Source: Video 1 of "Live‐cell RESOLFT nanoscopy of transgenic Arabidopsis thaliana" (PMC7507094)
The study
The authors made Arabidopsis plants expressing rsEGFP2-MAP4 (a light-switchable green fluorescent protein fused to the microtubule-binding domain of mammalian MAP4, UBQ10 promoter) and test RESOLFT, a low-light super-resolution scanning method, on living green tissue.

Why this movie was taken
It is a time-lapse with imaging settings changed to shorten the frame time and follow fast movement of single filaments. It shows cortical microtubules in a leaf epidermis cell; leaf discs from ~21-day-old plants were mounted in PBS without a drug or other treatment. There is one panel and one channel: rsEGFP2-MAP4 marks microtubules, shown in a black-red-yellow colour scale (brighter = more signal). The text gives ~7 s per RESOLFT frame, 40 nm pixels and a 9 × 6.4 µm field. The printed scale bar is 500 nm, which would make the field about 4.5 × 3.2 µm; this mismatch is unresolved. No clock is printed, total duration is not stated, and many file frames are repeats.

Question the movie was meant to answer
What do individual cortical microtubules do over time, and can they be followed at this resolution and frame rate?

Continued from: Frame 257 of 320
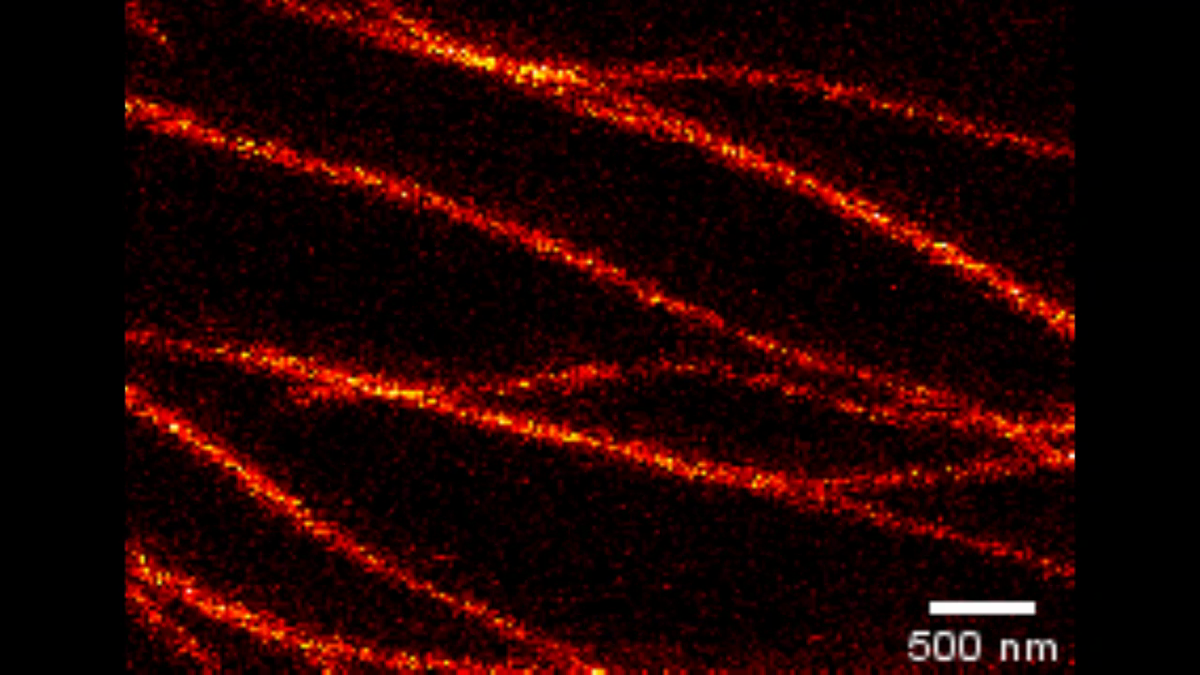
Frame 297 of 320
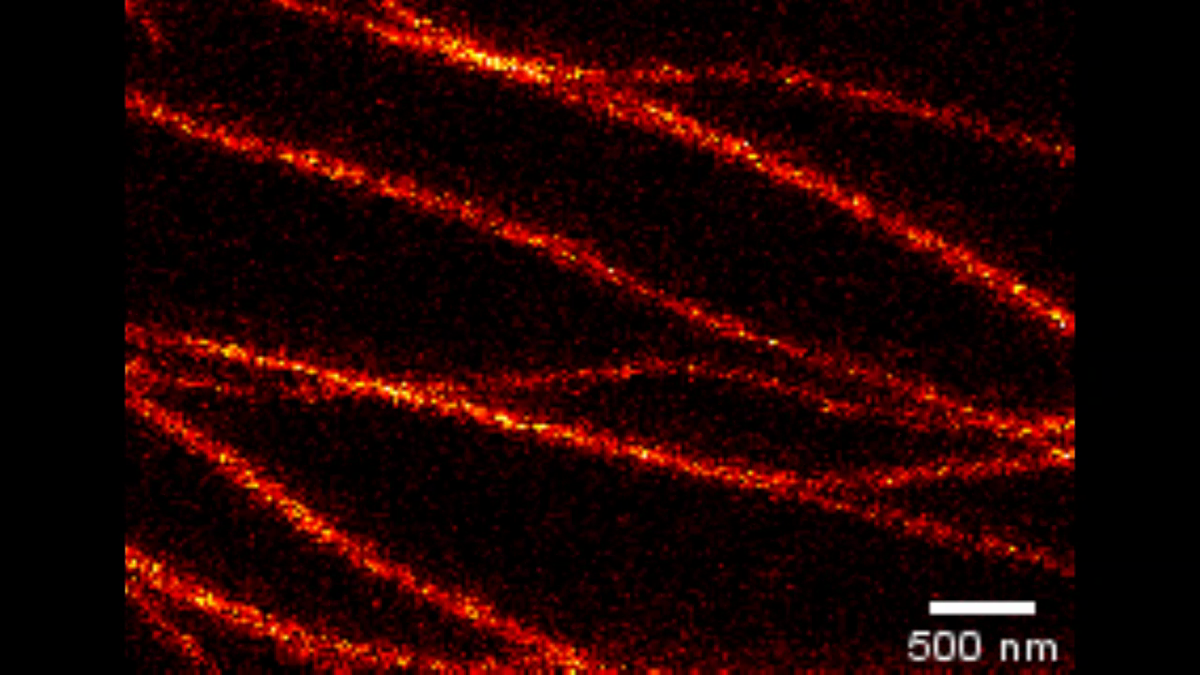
The relaxed, formerly hooked microtubule is almost certainly regrowing after rescue. Its faint end advanced beyond the lower bundle by ~0.2–0.3 µm per scan by the printed bar (twice that by the stated field size), in its original growth direction, covering ~0.8 µm to the field edge. It now lines up with the relaxed filament as one smooth path, while the bundle stays bright ahead of where they separate. Both points weigh against my alternative, a splaying zippered partner. The regrowing filament therefore crossed the bundle at a shallow angle rather than being captured, so an angle favourable for zippering does not guarantee it.

Near the edge its tip has come up against the next filament below; whether it crosses or bends alongside cannot be resolved. That neighbour has become thicker and brighter along its formerly thin far half. The extra rsEGFP2-MAP4 signal kept spreading outward as a moving front until it covered the visible length, which fits a second microtubule growing along it much better than a focus change.

The upper bundle and its junction persist, consistent with stable crosslinking.

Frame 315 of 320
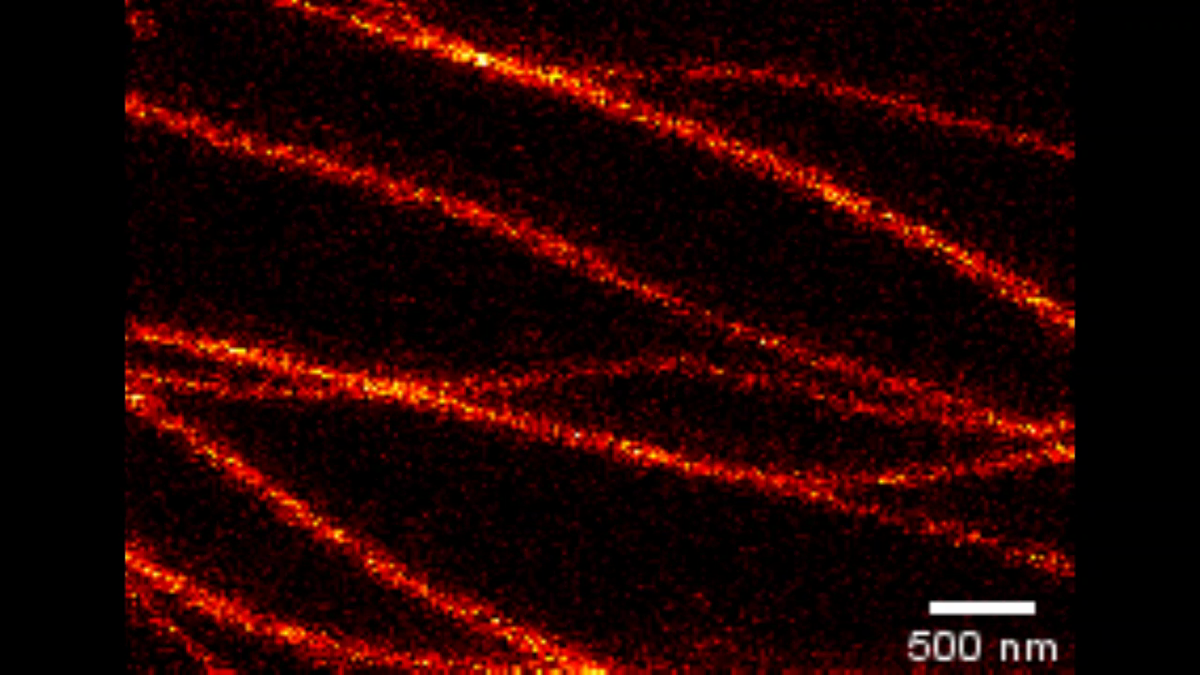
The array is mostly holding its arrangement, with no catastrophe or severing across two new scans, roughly 14 s if each takes ~7 s. The one likely growth is in the lower bundle, whose bright stretch spread the last ~0.3 µm by the printed bar (twice that by the stated field size) to the field edge. This quiet spell does not mean that plus ends have paused, because most ends are now outside the field. The regrown, formerly hooked microtubule persists, still crossing the lower bundle shallowly. Near the field edge it now looks separate from the filament below, which weakly argues against bundling there, although they may cross just outside.

The lower bundle's rear fork shifts only slightly, consistent with crosslinks that hold while unbundled arms flex. The upper bundle also persists, but the curved strand's rsEGFP2-MAP4 signal dims beside the junction in the latest scan. A small drift out of focus or changed overlap is likelier than severing, since faint signal still bridges the stretch.

A short filament in the upper corner retreated another ~0.1 µm. Its end has drawn back slowly through most of the movie, ~0.3 µm in the last ~3.5 min, near 0.1 µm/min. That is far slower than any plus-end shrinkage here and suggests slow loss from a minus end.

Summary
Cortical microtubules in this leaf cell rearranged through plus-end growth, shrinkage, rescue, bending and bundling. At 8 file frames per ~7 s scan, the movie spans roughly 4.5 min; rates use the printed bar and double with the stated field size.

During the first ~50 s, two plus ends grew about 0.3–0.5 µm per scan. The lower long microtubule's leading part swung across its neighbour and bowed, while its older half stayed in place. By ~1.4 min it had lost its leading stretch, probably through catastrophe, and the short segment had swung into a hook. By ~2 min the lower filament and a shrinking upper strand had been rescued, and a second microtubule had apparently grown along the upper filament and past its still end, opposite to the lower ends, showing mixed polarity.

From ~2 to 3.2 min, filaments zippered into a probably parallel lower bundle and a probably antiparallel upper one. The curved strand meanwhile lost half its signal in one scan. The hook then lost its leg, relaxed and, by ~4.3 min, had almost certainly regrown. Both bundles lasted to the end.

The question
The movie answers the question partly. Individual microtubules can be followed from scan to scan: free ends grow in frames 1–57, and a bow forms and shifts in frames 17–57. Between frames 57 and 137, filaments shrink and regrow; frames 137–217 show bundles forming, and frames 217–297 show the hook shrinking, relaxing and regrowing. A single filament appears ~70–80 nm wide by the bar, and strands ~0.2 µm apart can be told apart before they merge.

Several limits remain. Fast shrinkage removes micrometres within one scan, so its course and true rate are missed. Ends soon leave the small field, merged filaments can be counted only roughly from signal steps, and polarity must be inferred. The twofold scale mismatch leaves absolute speeds uncertain, and without a control, MAP4's own influence is unknown.

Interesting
1. Existing polymer zips together sideways. The upper pair's junction moved backward step by step (frames 161–217), suggesting that crosslinkers can pull filaments together after growth. I am confident of the closure but not of the crosslinker. Test: image MAP65-1 together with a plus-end marker, then compare *map65* mutants and a tubulin reporter without MAP4.

2. Weakly held leading ends swing, making crossovers unrelated to their growth line. The hook opened after losing its leg, suggesting that distant contacts stored bending. I am confident of the movement but unsure what drives it. Test: block actomyosin streaming, and compare *clasp* mutants.

3. Second microtubules seem to use older ones as tracks. Fronts of roughly doubled signal ran ~0.3 µm per scan along the upper filament (frames 41–105), the curved strand (73–137) and the neighbour (233–289). The neighbour's earlier extra signal (frames 113–129) and the curved strand's (169–177) vanished within one or two scans, leaving the older filament. The upper filament's old end never visibly moved, and a corner end retreated only ~0.1 µm/min, so both may be minus ends. I am confident of the fronts, less of the polymer count. Test: track EB1 comets and measure step changes in tubulin-reporter intensity.

